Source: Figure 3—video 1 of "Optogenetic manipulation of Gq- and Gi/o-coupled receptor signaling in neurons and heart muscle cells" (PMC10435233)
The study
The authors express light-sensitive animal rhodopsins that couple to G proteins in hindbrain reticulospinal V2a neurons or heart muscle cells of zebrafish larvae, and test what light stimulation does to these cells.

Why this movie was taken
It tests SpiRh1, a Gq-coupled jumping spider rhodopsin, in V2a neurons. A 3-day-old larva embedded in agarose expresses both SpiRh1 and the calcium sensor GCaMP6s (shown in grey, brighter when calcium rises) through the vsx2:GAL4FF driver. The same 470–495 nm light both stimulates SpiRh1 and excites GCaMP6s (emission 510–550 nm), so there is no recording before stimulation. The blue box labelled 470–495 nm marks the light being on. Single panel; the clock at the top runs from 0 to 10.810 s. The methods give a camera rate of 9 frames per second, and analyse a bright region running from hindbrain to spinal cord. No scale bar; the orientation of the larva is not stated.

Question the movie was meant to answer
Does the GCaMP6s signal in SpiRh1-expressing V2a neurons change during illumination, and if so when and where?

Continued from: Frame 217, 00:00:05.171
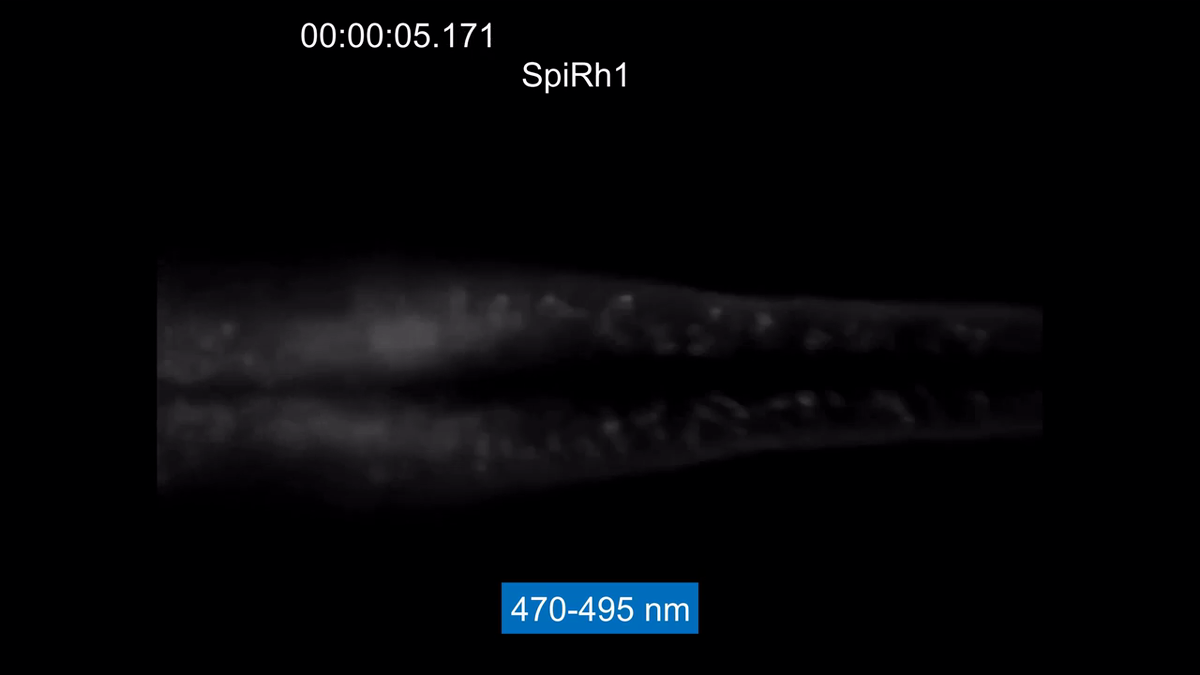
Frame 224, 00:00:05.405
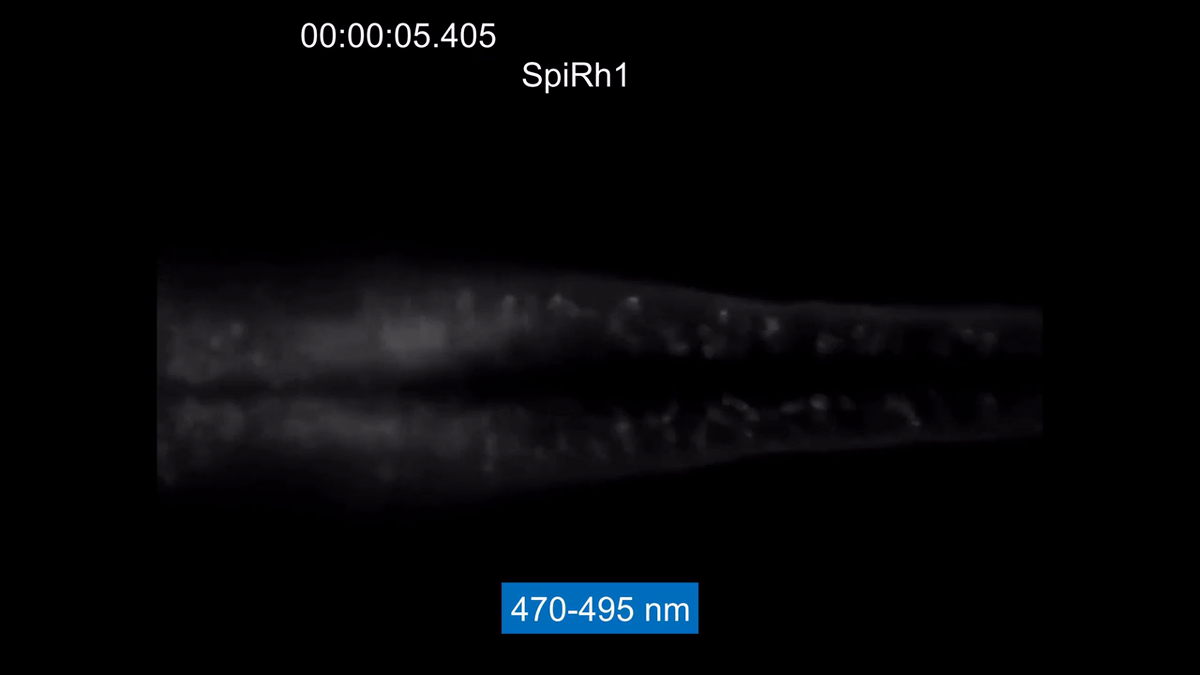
The larva continues to relax after the fourth twitch while the V2a neurons keep their calcium high. Between 5.205 and 5.305 s, the hindbrain patch and the spinal somata on both sides slide together a little further toward the tail, and many somata sharpen. They then hold position through 5.405 s, although this may be only one camera exposure shown repeatedly. The shared shift points to the trunk returning, not to new cells activating.

The curved streaks on the dimmer side keep their shape and become thinner and crisper as the cells around them sharpen. Motion blur should have faded, so I now favour elongated somata or V2a neurites coming into focus over my earlier reading of somata moving during the exposure. Their sharper look does not show that calcium is entering them.

The GCaMP6s signal in the patch is roughly unchanged and the opposite column shows no clear rise, consistent with a calcium plateau under continued SpiRh1 stimulation. Slow GCaMP6s decay could also hide an early fall.

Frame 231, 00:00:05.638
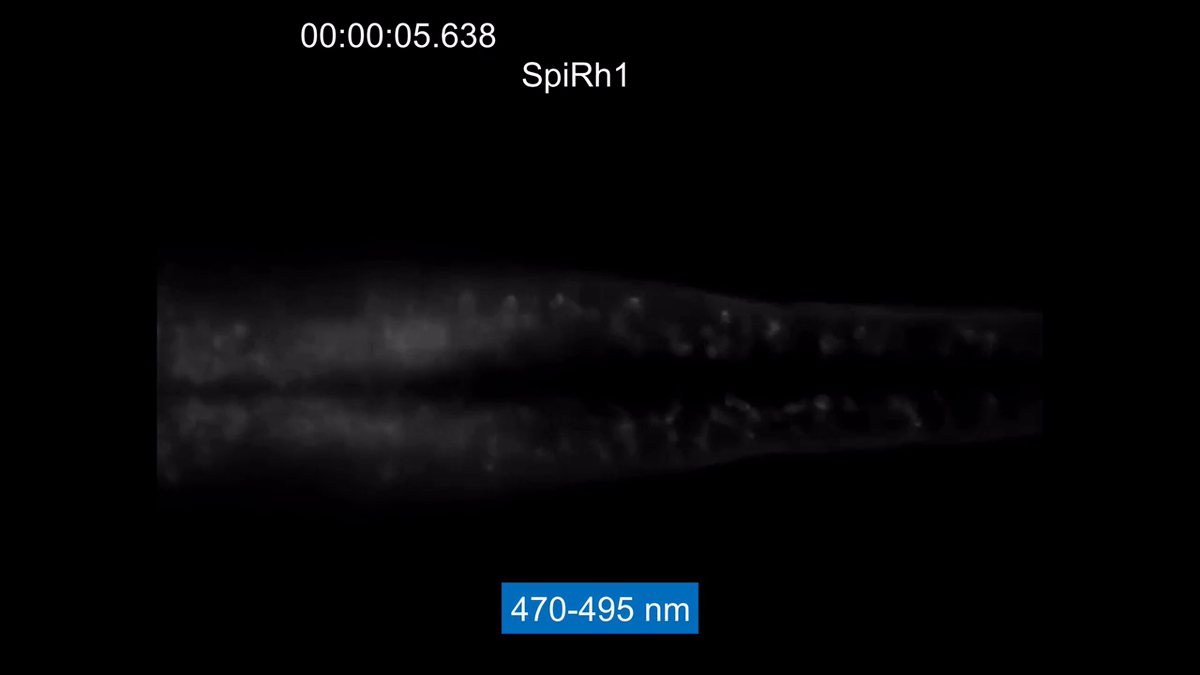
The V2a neurons begin to lower their calcium from the plateau as the larva comes almost to rest after the fourth twitch. The GCaMP6s signal falls by somewhat under a tenth in the brighter hindbrain column and in the opposite one over about 0.23 s, and by roughly 15% along the presumed spinal cord on both sides. Spinal somata creep slightly tailward and stay resolved or become crisper, so the trunk muscles are probably almost relaxed, and no new twitch appears.

The curved structures on the dimmer side keep their form while the body is nearly still, further supporting elongated somata or neurites rather than motion blur.

A shared fall in hindbrain and cord without blurring fits calcium clearance exceeding release and entry, as in the earlier lull, even though light still activates SpiRh1. A small focus change or sensor bleaching could add to it, and slow GCaMP6s decay could hide a larger drop in firing.

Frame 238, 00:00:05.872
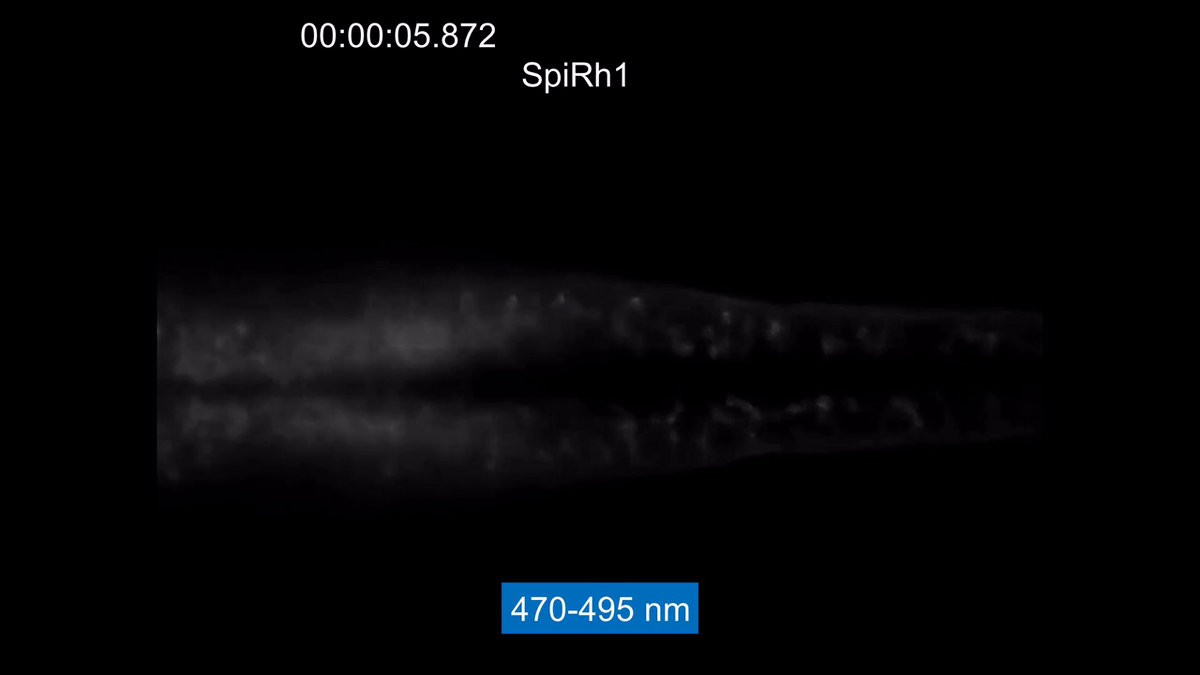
The V2a neurons keep lowering their calcium from the second plateau. The GCaMP6s signal fades gradually over about 0.23 s, by just under a tenth in the brighter hindbrain column, whose compact tailward region stands out less, and nearly as fast in the opposite column. The signal along the presumed spinal cord falls by about a sixth on both sides.

The larva makes no new twitch: spinal somata on both sides creep only marginally tailward and stay resolved. A smooth fall in a nearly still animal resembles the lull before 4.7 s and fits clearance outpacing calcium release and entry, perhaps because firing has eased while SpiRh1 is still illuminated. A repeating rise and fall could reflect bursts of firing or IP3-driven store cycling, which this movie cannot distinguish.

The curved structures beside the dimming spinal somata look thinner and crisper, so those cells are not simply going out of focus, and less calcium probably accounts for much of the fall. Bleaching could add to the fade.

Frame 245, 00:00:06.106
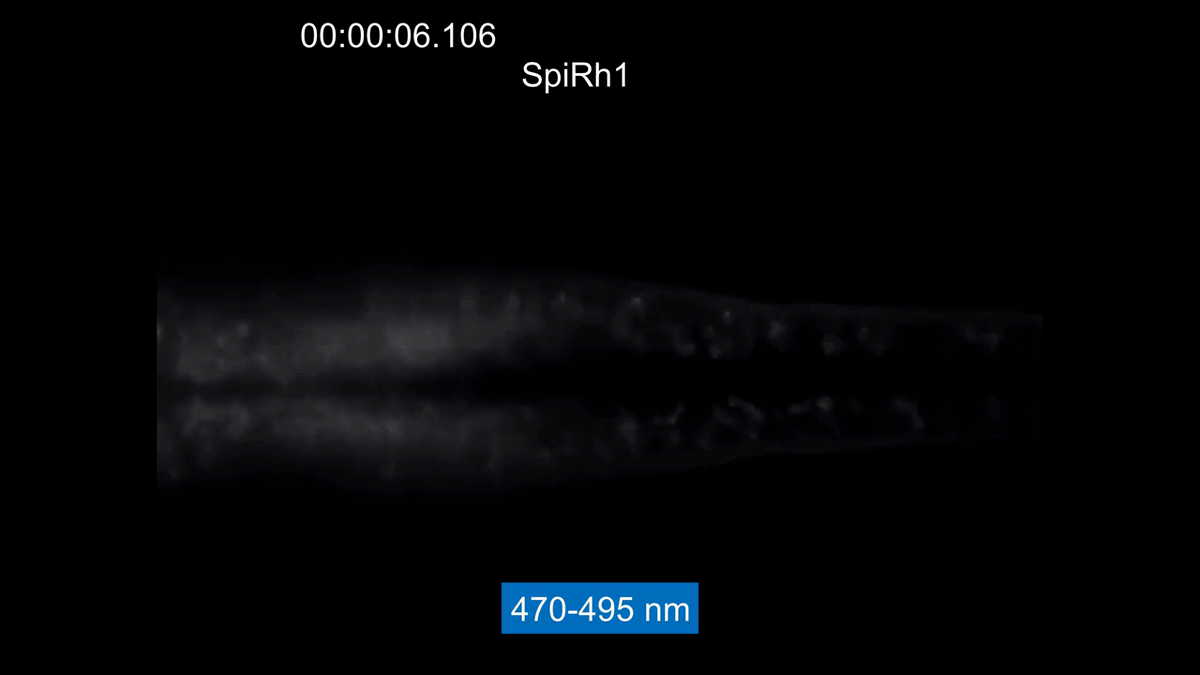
The V2a neurons continue to lose calcium at about the same pace. The GCaMP6s signal in both hindbrain columns is roughly 8% lower at 6.106 s than at 5.872 s, and the signal along the presumed spinal cord is about a fifth to a quarter lower on both sides. The change arrives in steps, because the display repeats a camera exposure from about 5.97 to 6.07 s, so the apparent halt there is not a pause in the cells. The hindbrain patch still stands out from the tissue around it.

The larva stays almost still. Spinal somata dim at the latest step, and the most tailward ones fade most, but their outlines and positions hardly change. A tilt out of the focal plane would be expected to blur or displace them, so falling calcium in many neurons together is the simpler reading, although bleaching may contribute and very faint cells may drop below what the display can show. Clearance therefore still outpaces calcium release and entry under continued light, and no new twitch accompanies it.

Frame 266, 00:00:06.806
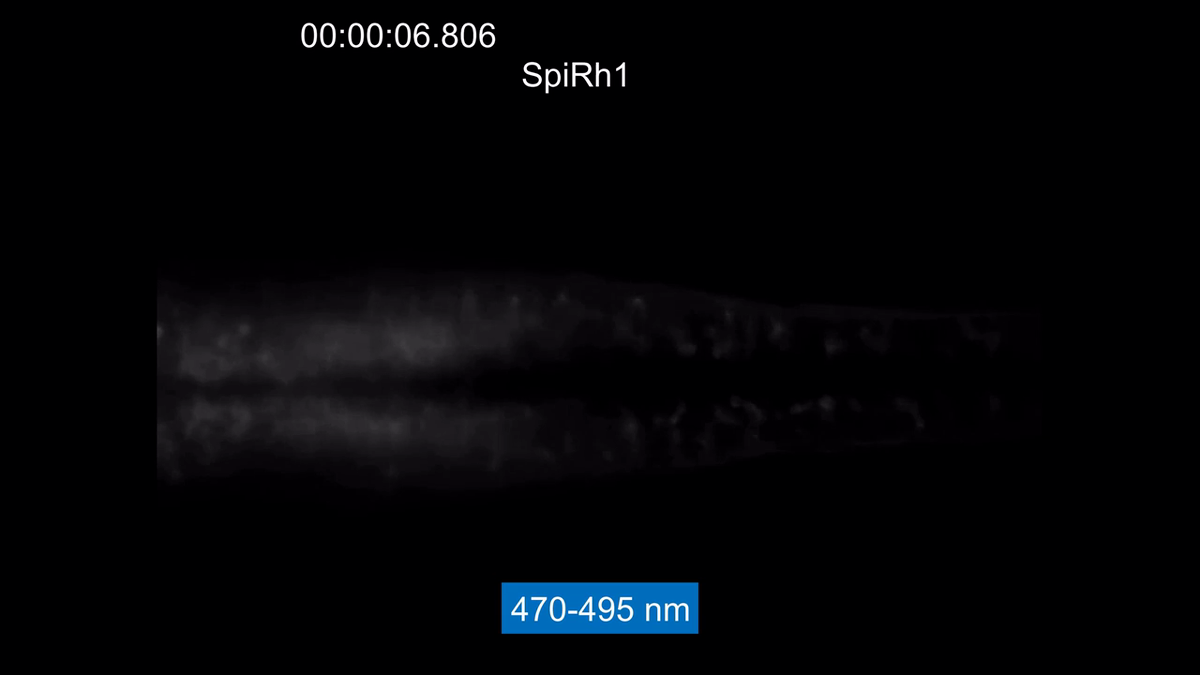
The V2a neurons keep lowering their calcium, now more slowly. Over 0.7 s the GCaMP6s glow fades by about an eighth in the brighter hindbrain column and slightly less in the opposite one, while the patch stays brighter than its surroundings. Along the presumed spinal cord the signal falls by a little over a quarter. With no abrupt step, this decelerating course fits clearance outpacing release and entry while SpiRh1 is still illuminated, perhaps because firing has eased; bleaching could add to it.

The larva stays almost still, with hindbrain cells and spinal somata barely moving. The longer quiet spell accompanies falling calcium, which fits V2a activity driving the earlier twitches but does not prove it.

Many spinal somata dim while the curved neurites or somata beside them become thinner and crisper. Their detail is kept, so loss of focus explains little of the fading, though the clearing of overlying haze may make the processes easier to see.

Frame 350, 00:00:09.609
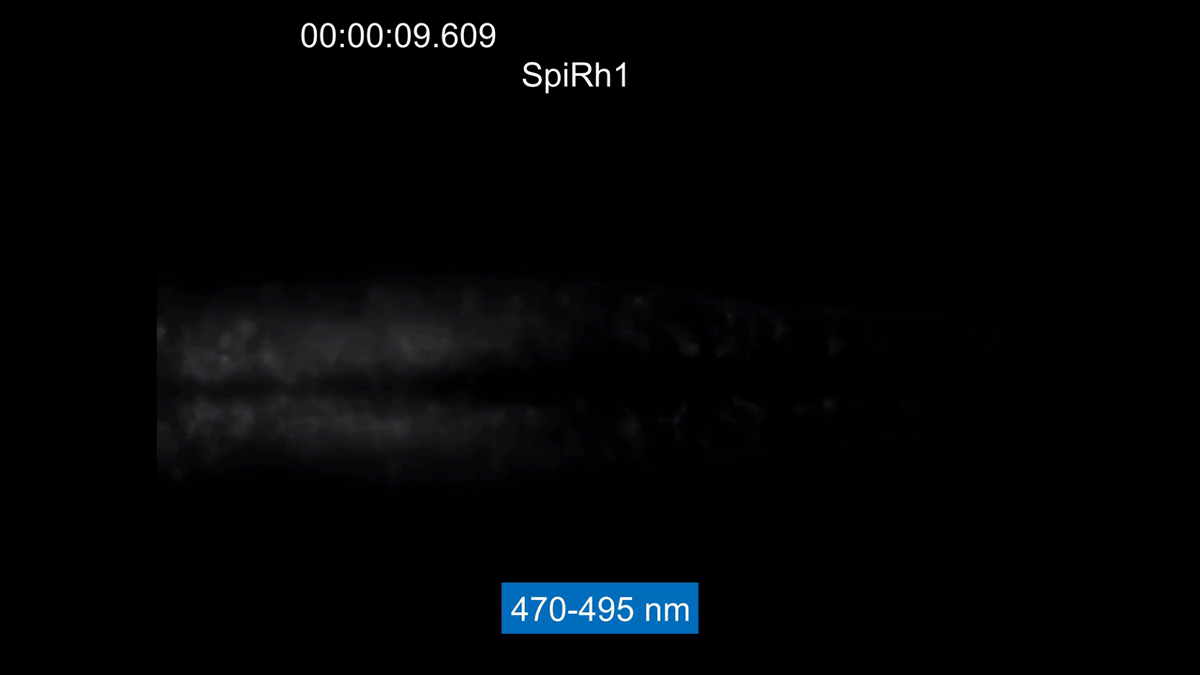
The V2a neurons lower their calcium further and then nearly stop: the GCaMP6s glow in the brighter hindbrain column falls until about 8 s and then levels off roughly 60% above its level before the response, while the opposite column keeps drifting down to about 30% above. There is no third rise in the patch. Since about 5.4 s the fall has followed a time constant near 1 s, which fits calcium clearance plus GCaMP6s unbinding, with bleaching as a possible contributor.

The light is still on, so the peak is transient and only a smaller raised level persists. SpiRh1 or Gq signalling may desensitise, stores may run low or firing may ease. In other work, spider rhodopsin in its resting and active states absorbs alike and a second photon reverts it (PMC6451042), so steady light may also keep only part of the receptors active.

The spinal somata and curved neurites fade most but keep their detail and barely move, so falling calcium explains this better than defocus. The outline glow fades with them, as scattered GCaMP6s light should. Rounded cells near the head end of the brighter column become slightly brighter and crisper after 8 s, perhaps from activity or a slow focus change. No twitch is evident.

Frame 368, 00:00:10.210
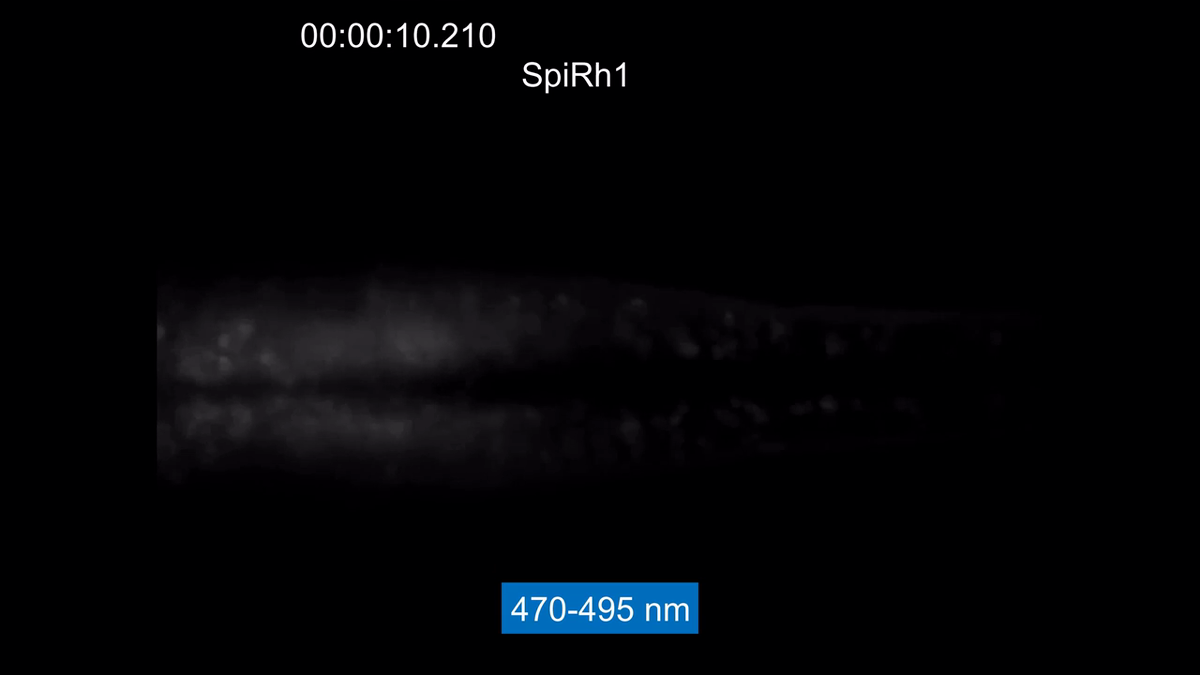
The larva probably twitches a fifth time, ending about 4 s of near stillness, and V2a calcium steps up with it. Cells on both sides hold position through 9.809 s, smear together from about 9.84 s, and are resolved again by about 9.98 s close to where they were. GCaMP6s had been level beforehand, at its lowest since the main response but still well above its starting level, so no measurable rise precedes this twitch and the link I drew between raised calcium and movement weakens. A brief V2a burst could precede a detectable GCaMP6s rise, but spontaneous movement is equally possible.

Afterwards the hindbrain column with the patch is nearly a fifth brighter, the opposite column only a few percent. The rise is almost complete by the first sharp exposure and then holds, as expected if motor-related input or a short burst of firing had loaded these cells with calcium. It is smaller than the two earlier rises.

Spinal somata also brighten on both sides, appearing as rounder spots that replace some curved outlines, and the body-edge glow returns. Their rounder look suggests that a slightly different focal plane adds to any calcium rise there.

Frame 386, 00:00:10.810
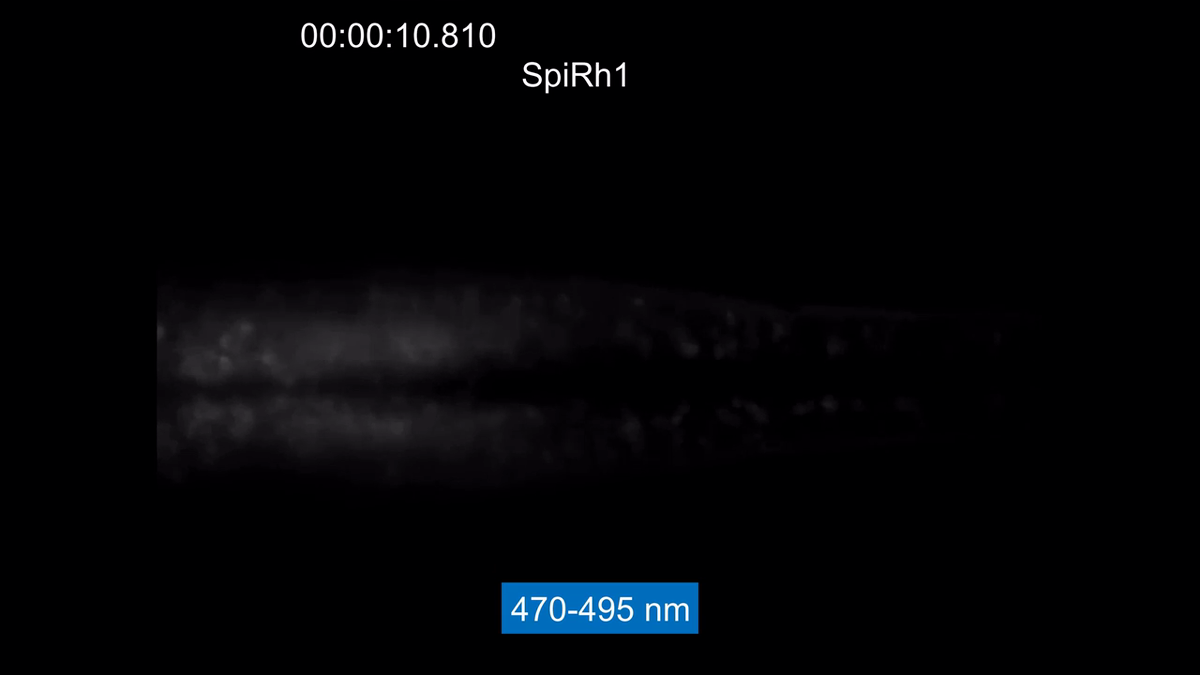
The V2a neurons let the small calcium rise that came with the fifth twitch decay: over the last 0.6 s, GCaMP6s in the brighter hindbrain column fades gradually, losing about half of that gain but ending still about a tenth above its level before the twitch. The opposite column is unchanged. An abrupt rise followed by a slow fade fits a brief burst of calcium entry or release, followed by clearance and GCaMP6s unbinding, though part of the step may be focus.

The larva makes no new twitch. Spinal somata stay in place on both sides, but several become smaller and fainter along with the body-edge glow, which fits falling calcium or slight settling of the trunk.

Across the movie, calcium starts to rise at 1.87 s on one side, becomes bilateral near 3.5 s, peaks again near 5.2 s and subsides under continuous light to a level still above the start. The rise is strongest in one hindbrain column. That fits a delayed, mostly transient SpiRh1–Gq response, but without a SpiRh1-negative larva here, spontaneous activity and movement remain possible contributors.

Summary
V2a neurons are excitatory cells whose descending axons help drive swimming. SpiRh1 should couple light to Gq, phospholipase Cβ and IP3, releasing stored calcium and probably depolarising the cells. Here, V2a calcium stayed near its starting level for about 1.8 s of light, apart from a slight dimming. At 1.868 s GCaMP6s stepped up in a patch of one hindbrain column and in somata farther along the same side, while the body was still. It rose steeply from 2.24 s, with a small jerk, and again across a twitch at 2.7 s. The opposite column rose mainly from about 3.4 to 3.8 s, around a second twitch, so both sides shared a first peak near 4.0 s. Calcium eased until about 4.67 s, rose again and peaked near 5.2 s around the strongest twitch, at 5.04 s. It then fell smoothly, with a time constant near 1 s, and levelled off by about 8 s in the brighter column. A twitch near 9.85 s came with a small rise that had half decayed by 10.810 s.

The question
Yes, GCaMP6s changes during illumination: it starts to rise at about 1.9 s, peaks near 4.0 and 5.2 s and then subsides, remaining above the start. On the movie's display scale, the brighter hindbrain band peaks at nearly three times its level before the response and the opposite one at just over twice. The presumed spinal cord shows the largest relative change, but it starts near the display's black level and its somata also change focus, so its size is uncertain. Comparing 1.835 with 1.868 s shows the onset without movement; 0.000 with 4.004 and 5.171 s shows the rise; 6.106 and 9.609 s show the decline. In this study's swimming recording, another SpiRh1 larva began beating its tail about 1.8 s after its light came on, matching this onset, whereas a channelrhodopsin larva moved within 0.1 s. Under the same 470–495 nm light, a larva with the SpiRh1[S186F] variant showed no rise during about 2.3 s of baseline. These comparisons support a SpiRh1 response, but single larvae and no SpiRh1-negative sibling here leave it unproven.

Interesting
1. Hindbrain calcium rises first and most on one side; the other follows about 1.5 s later. This could reflect unequal SpiRh1 expression, excitability or turning-type motor drive: in other work, V2a clusters in the rostral medulla and caudal retropontine hindbrain specialise in steering (PMC10545542). I am confident of the lag but not its cause. Volumetric imaging of several larvae, with a calcium-independent reference fluorophore and measured SpiRh1 levels, would test it.

2. Calcium rises twice, then falls while light continues. This could reflect bursts of firing, IP3-driven store cycling or movement feedback, followed by desensitisation. The light could also limit itself: spider rhodopsin's resting and active states both absorb maximally at 535 nm, and a second photon reverts it (PMC6451042). I am fairly sure of both rises, since the patch stays bright through large body shifts. Imaging paralysed larvae with electrical recording, then blocking phospholipase C or depleting stores, would help separate these.

3. The first calcium step precedes the jerk and twitches between 2.24 and 5.04 s, and quiet accompanies the decline, which fits V2a firing recruiting spinal motor circuits. In a companion study with brief light, siblings without the opsin moved within 8 s in only 4–7 of 48 trials per line (PMC10435232). Yet the twitch near 9.85 s follows no measurable rise, and each twitch may itself add calcium. I have modest confidence in causation. Faster imaging with motor-nerve recordings, compared with SpiRh1-negative siblings, would show which comes first.

